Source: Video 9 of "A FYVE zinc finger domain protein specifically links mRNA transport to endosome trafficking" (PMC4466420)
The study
The authors work with the corn smut fungus U. maydis, strain AB33, in which hyphal growth is induced by switching the nitrogen source. They study Upa1, a protein with a PAM2 motif, ankyrin repeats, a FYVE zinc finger (a type of domain known to bind endosomal lipids) and a RING domain, and ask which parts of it matter for its location and function.

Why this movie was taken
It belongs to a set of truncated or mutated Upa1 versions, each fused to Gfp at the C-terminus, filmed in living hyphae. Here the hypha expresses Upa1ΔN6-Gfp, which lacks a large N-terminal part but keeps the C-terminal FYVE and RING domains. Single panel, one hypha, one fluorescence channel, shown inverted, so darker means more Gfp signal. 150 frames, 200 ms exposure each; the printed clock runs from 0 to 29.8 s. Scale bar 10 µm. Which end is the growing tip is not stated.

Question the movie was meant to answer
Where is this truncated Upa1-Gfp found in the hypha, and how does its signal behave over time?

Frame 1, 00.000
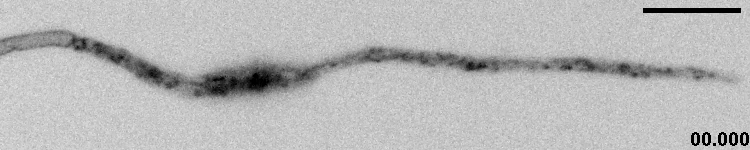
The system is a hypha of *U. maydis*, a long cell that grows at its tip and depends on transport along microtubules. In earlier work on this fungus, kinesin-3 and dynein shuttle early endosomes both ways along the hypha, and these carry mRNAs and proteins as well as membrane cargo. FYVE domains typically bind PI3P, the lipid that marks early endosomes, while PAM2 motifs bind poly(A)-binding protein, so full-length Upa1 could link the two. The experiment asks whether Upa1 without its large N-terminal part, but with FYVE and RING, still reaches endosomes and travels with them.

Upa1ΔN6-Gfp is already unevenly distributed: small foci sit on a weaker cytoplasmic haze along most of the hypha, suggesting that some of the protein is bound to discrete structures. It is densest in the swollen middle, where patches merge around a paler area, possibly a vacuole; greater cell thickness and out-of-focus signal probably add to this. Signal drops abruptly at one end, where only a faint outline continues. This is probably an emptied, septated rear section, as these hyphae normally leave behind, which would make the tapered end the growing tip. A single frame cannot show whether the foci are moving endosomes or stationary accumulations.

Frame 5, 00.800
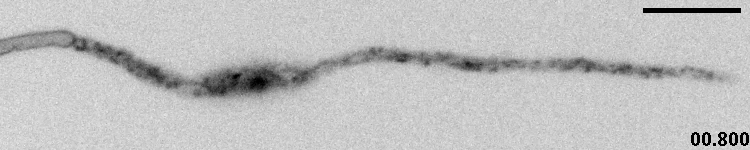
At least part of the Upa1ΔN6-Gfp sits on structures that move in a directed way. In the swollen region, one compact focus keeps its identity across the interval and advances about 1.7 µm toward the tapered end, slowly at first and then faster, averaging roughly 2 µm/s. In the thinner arm, a second focus starts about 11 µm behind the apex and runs about 2 µm toward it, also at a little over 2 µm/s. Steady displacement at this speed in two separate places suggests motor-driven transport rather than diffusion, and it fits early endosomes on microtubules. The truncated protein therefore probably still binds endosomes, most simply through FYVE, though without an endosome marker this remains an inference.

Not all of the pool travels. The large dense patch ahead of the first focus and the small ring-like structure beside the emptied section hardly shift, so they may be slower compartments such as vacuoles, or crowded accumulations. Most other foci in the arm are too closely packed to show whether traffic runs both ways.

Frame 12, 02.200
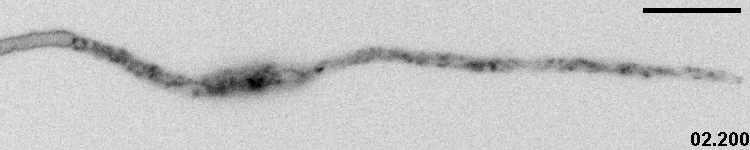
Directed transport of Upa1ΔN6-Gfp continues. In the swollen region, the focus followed earlier moves a further micrometre or more toward the tapered end within about 0.4 s. It is then lost against the dense patch, so whether it stops there or passes through cannot be told. A second focus beyond the patch heads the same way into the narrow neck, skirting the pale area. That area stays free of label and keeps its place, which fits a vacuole that carriers must pass around in a thin layer of cytoplasm.

At the tapered end, the signal now reaches the very apex as a small focus. The hypha cannot grow this far in 1.4 s, so labelled carriers have probably arrived there along the microtubules. The dense patch and the ring beside the emptied section remain in place, supporting a separate, slow pool. No retrograde run can be followed with confidence yet, so two-way traffic remains unproven.

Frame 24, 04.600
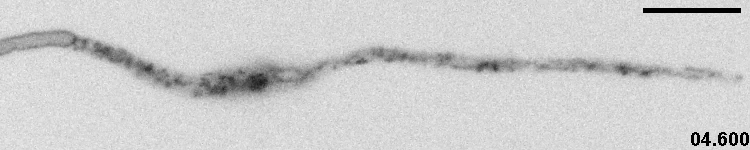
Upa1ΔN6-Gfp carriers now travel both ways along the same stretch of hypha. The focus that had entered the neck continues outward into the arm, covering roughly another 4-5 µm toward the tapered end by about 4 s at a little over 2 µm/s. Meanwhile a second carrier comes the other way, leaving the arm around 3 s and covering about 3 µm toward the neck by 4.6 s at a similar speed. Their paths meet a few micrometres beyond the neck near 4 s, and a strongly labelled focus continues toward the swollen region. The simplest reading is that two carriers pass each other, although two foci that touch could also exchange identities. Sustained runs in opposite directions fit early endosomes moved by kinesin-3 and dynein. In the middle of these hyphae, however, microtubules point both ways (PMC5476193), so direction alone does not name the motor.

Beside the dense patch, another focus lingers for about a second. By 4.4 s a focus lies 1-2 µm farther from the tapered end, so a paused carrier probably left that way. The patch itself hardly moves and the pale area still excludes label. A focus is repeatedly seen at the apex, though whether it is one retained carrier or successive arrivals is unclear.

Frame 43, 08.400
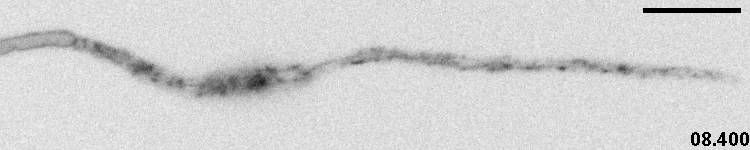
Upa1ΔN6-Gfp carriers meet and pass in the neck. The carrier already heading away from the tapered end crosses from the arm to the neck, covering about 5 µm between 4.6 and 6.4 s at nearly 3 µm/s. A second focus approaches from the swollen region, and near 6.4 s the two overlap as one strongly labelled spot. They then separate: one focus continues past the pale area into the swollen region by about 7 s, while another moves out through the neck and covers about 5 µm by 8 s at a similar speed. The brief brightening in the neck is therefore best explained by two endosomes overlapping, not by one pausing there; a swap of direction on contact would look the same. Either way, two-way transport is now shown.

Farther out, a focus leaves the region of the stationary, strongly labelled site about 12 µm behind the apex and runs about 5 µm away from the apex between roughly 6 and 8.4 s. Label at the apex fades after about 6 s, which fits carriers that arrive and leave, unless the tip drifted out of focus. The dense patch and the label-free area stay in place, as expected for slower compartments.

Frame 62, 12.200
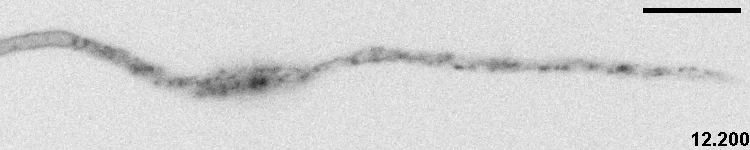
Upa1ΔN6-Gfp carriers now make the longest clear run so far. A compact focus just beyond the neck travels toward the tapered end through the whole proximal arm, covering about 10-11 µm from 8.4 to 12.2 s at nearly 3 µm/s without a visible stop. It passes label that stays in place, so slow compartments do not block the track. This length and speed are hard to explain except by processive transport on microtubules.

The opposite direction is equally clear. Starting close to where the first carrier set out, a second strongly labelled focus waits until about 9.2 s, then covers about 5.5 µm back across the neck by 11.5 s at roughly 2.4 µm/s and slows where the hypha widens. A third focus leaves the swollen region at about 9.4 s and moves outward through the neck; the two overlap near 10.6 s and then separate. Carriers therefore pass each other in a neck only about a micrometre wide, probably on different microtubules or different sides of one bundle.

At the apex, a faint focus reappears near 9.8 s and then weakens again, fitting renewed arrival and departure, although focus drift remains possible. The dense patch stays put, so Upa1 reduced to its FYVE-containing C-terminal part is still divided between mobile and slow pools.

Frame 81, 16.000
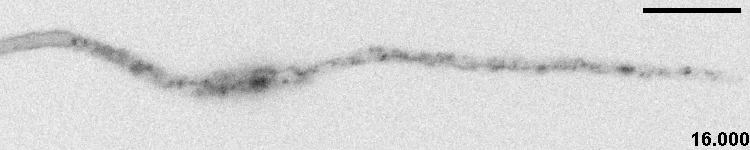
Upa1ΔN6-Gfp carriers reverse direction. In the middle of the narrow arm, a focus moves away from the tapered end for about 2 µm between 12.2 and 13 s, lingers, creeps back a little farther until about 15 s, and then sets off toward the apex, covering more than 1.5 µm by 16 s. The slow creep into and out of the turning point makes one carrier more likely than two that happened to meet. In this fungus early endosomes can turn when dynein binds or leaves a kinesin-3-driven endosome, or when the endosome hops to an oppositely oriented microtubule (PMC4148197); the movie cannot tell which occurred here. A similar but less secure reversal occurs along the upper margin of the swollen region, where a focus edges about 1.6 µm outward by 14.8 s and foci then appear successively farther back at about 2 µm/s. Another rearward run of nearly 3 µm passes toward the neck between 12.6 and 13.8 s.

The arm also holds slower label: one strong focus about 12 µm behind the apex hardly moves throughout, and a weaker one about 3 µm behind the apex shifts less than 1 µm. These may be paused endosomes or larger compartments, so the slow pool is not confined to the swollen region. The dense patch remains in place.

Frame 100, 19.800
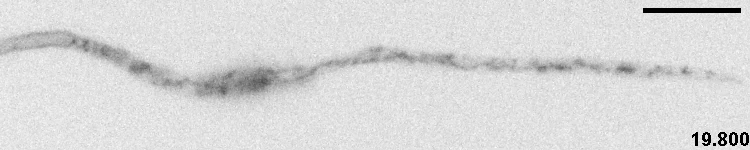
Upa1ΔN6-Gfp carriers meet and pass slow accumulations in the narrow arm. The carrier that has just turned runs toward the tapered end at roughly 2-2.5 µm/s and reaches, near 18 s, a weaker focus that stays in place about 20 µm behind the apex. That site becomes distinctly stronger and stays so for almost a second. From about 19 s a focus moves out again on the apex side, and by 19.8 s it lies about 2 µm beyond, while the resident focus remains. The simplest reading is that one carrier slowed or paused beside the resident structure and then moved on; whether the two touched, or exchanged membrane or protein, cannot be seen.

Traffic also runs both ways in the section behind the swollen region. One focus moves about 2 µm toward the swelling between roughly 17.2 and 18.8 s, while another moves about 3.5 µm toward the emptied section between 17.6 and 19.4 s, at about 2 µm/s. Label on carriers therefore reaches almost the whole living part of the hypha.

The strong focus nearer the apex and the dense patch hardly move, so the slow pool persists while mobile carriers pass by. Mobility evidently survives loss of the N-terminal region, although mRNA cargo is not tested here.

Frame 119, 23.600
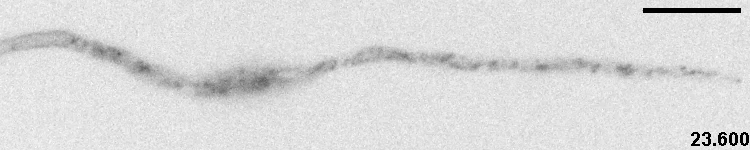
Upa1ΔN6-Gfp carriers continue long runs in both directions. The carrier that passed the resident focus in the arm keeps going toward the tapered end, covering nearly 5 µm between 19.8 and 22.8 s before it reaches the strong focus about 12 µm behind the apex, where it can no longer be separated. Counted from its turning point, it has travelled about 12 µm with at least one slowdown. In the neck, a strongly labelled focus moves about 4 µm in the same direction between 19.8 and 22 s, at nearly 2 µm/s. A weaker focus in the thin layer of cytoplasm bordering the pale area shifts only slightly and then fades, so it is probably a slower or paused carrier.

The apex shows a departure. A focus stays there for about half a second from 20.4 s, then moves back, and label lies about 5 µm behind the apex by 23.4 s; a new focus has appeared at the apex by 23 s. This supports brief visits over stable anchoring. Near the ends of these hyphae microtubules share one orientation (PMC5476193), with plus ends toward the tip, so this return was probably dynein-driven.

The dense patch and the strong arm focus keep their places. Cell signal has fallen to about half its starting level, and the diffuse haze outside the cell has faded as well, so bleaching explains the loss better than release from membranes.

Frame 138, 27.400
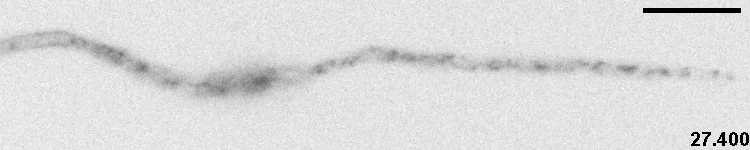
Upa1ΔN6-Gfp carriers pass each other near the apex, while the overall distribution hardly changes. From about 25.6 s a compact, strongly labelled focus some 5 µm behind the apex runs away from it, covering about 3 µm by 27.4 s at roughly 2 µm/s. Over the same time another focus moves out the other way, from about 4 µm to about 1 µm behind the apex, slowing as it approaches. Label that stood at the apex at 23.6 s fades, so the focus now about 1 µm behind it is an arriving carrier, not one that has just left. Arrival and departure together explain how a roughly constant distribution can coexist with continuous transport.

In the neck, label that had stayed in place for several seconds becomes compact and begins to shift toward the tapered end from about 27 s, by nearly a micrometre at 27.4 s; this looks like a paused carrier starting to move. Beside the dense patch, a small focus at the margin of the pale area becomes compact and stronger around 24.8 s, then weakens without travelling more than about half a micrometre. It may be a tethered or paused endosome briefly joined by another carrier, although focus changes could look similar. The dense patch and the strong focus about 12 µm behind the apex persist.

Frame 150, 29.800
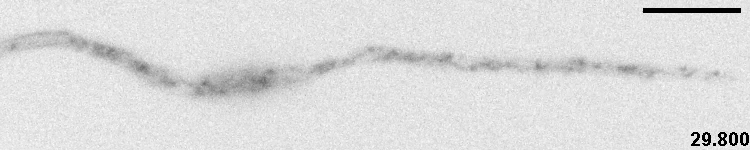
Upa1ΔN6-Gfp ends the movie divided, as before, between mobile carriers and slower accumulations. The carrier leaving the apical region continues for another micrometre or so and then stops about 9 µm behind the apex, where its label stays to the end. The incoming carrier dwells about 1 µm short of the apex, reaches it near 28.4-28.8 s and fades by 29.4 s, again a brief visit, although focus drift remains possible. In the neck, the focus that had begun to move advances about another micrometre and stops by 28.2 s at a site that already held label. Slow approaches and stops of this kind suggest that some of the stationary label consists of carriers that have paused.

The dense patch and the strong focus about 12 µm behind the apex stay in place.

Across the movie, Upa1 lacking its N-terminal part still associates with structures that run both ways along the hypha, probably early endosomes bound through FYVE. In the same study, the version without FYVE and RING spreads evenly through the cell, while the version lacking only RING still shuttles, which points to FYVE. An endosome marker would be needed to identify the carriers here, and mRNA transport was not tested.

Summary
The hypha moves early endosomes along microtubules with kinesin-3 and dynein, as known from earlier work. Upa1ΔN6-Gfp, which keeps FYVE and RING, is divided between mobile carriers and slower accumulations above a cytoplasmic haze. Carriers run both ways at about 2-3 µm/s. Outward runs, toward the tapered end and likely growing tip, include about 7 µm through the neck between 1 and 4 s, about 12 µm through the arm between 8 and 12.6 s, and another of about 12 µm between 15 and 22.8 s. Rearward runs include about 10 µm from the arm to the neck by 6.4 s, about 5.5 µm across the neck between 9.2 and 11.5 s, and about 5 µm from near the apex between 25.6 and 28 s. Carriers meet and separate in the neck near 6.4 and 10.6 s, and one in the arm turns from rearward to outward near 15 s. Traffic also runs both ways behind the swollen region. A dense patch in the swollen region and foci about 12 and 20 µm behind the apex hardly move, while apical label comes and goes. The overall distribution stays nearly constant as total signal falls by more than half, probably through bleaching. The rear section, bounded probably by a septum, carries no comparable foci.

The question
The movie answers this largely. Upa1ΔN6-Gfp is found in foci along the living part of the hypha, in denser accumulations in the swollen region, and in a diffuse pool. Many foci shuttle in both directions, with similar numbers of outward and rearward runs; others stay in place throughout. Single identities can be lost where foci overlap, but sustained runs in both directions cannot be explained that way. Losing the N-terminal part therefore does not abolish association with moving structures. Compared with full-length Upa1 in the same study, fewer clear runs stand out and more stationary label and haze remain, but one hypha cannot show whether this is typical. That the carriers are early endosomes bound through FYVE is an inference from related movies: Upa1 without FYVE and RING spreads evenly, and full-length foci stop when microtubules are destabilised. This movie has no endosome marker and no mRNA label.

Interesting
1. A slow pool persists beside mobile carriers. The dense patch could be vacuole-associated membrane, clustered endosomes or aggregated protein. I am confident it stays put, not of its identity. Co-imaging Rab5a, Rab7 and a vacuolar dye, with photobleaching to measure exchange, would separate these.

2. A carrier meets a resident focus about 20 µm behind the apex near 18 s, and about a second later a focus leaves on the far side while the resident remains. I am fairly confident it passed after a slowdown or pause; whether material was exchanged is unknown. Faster two-colour imaging, with photoactivated carriers, could show whether label is transferred.

3. Apical label reflects brief visits: a focus at the apex moves back after about 21 s, and an incoming one reaches it near 28.5 s. My confidence is moderate to high, because these runs can be followed, although focus drift may contribute to the fading. Microtubules near the tip share one orientation (PMC5476193), so conditional dynein inactivation should prolong apical stays if dynein drives departure.

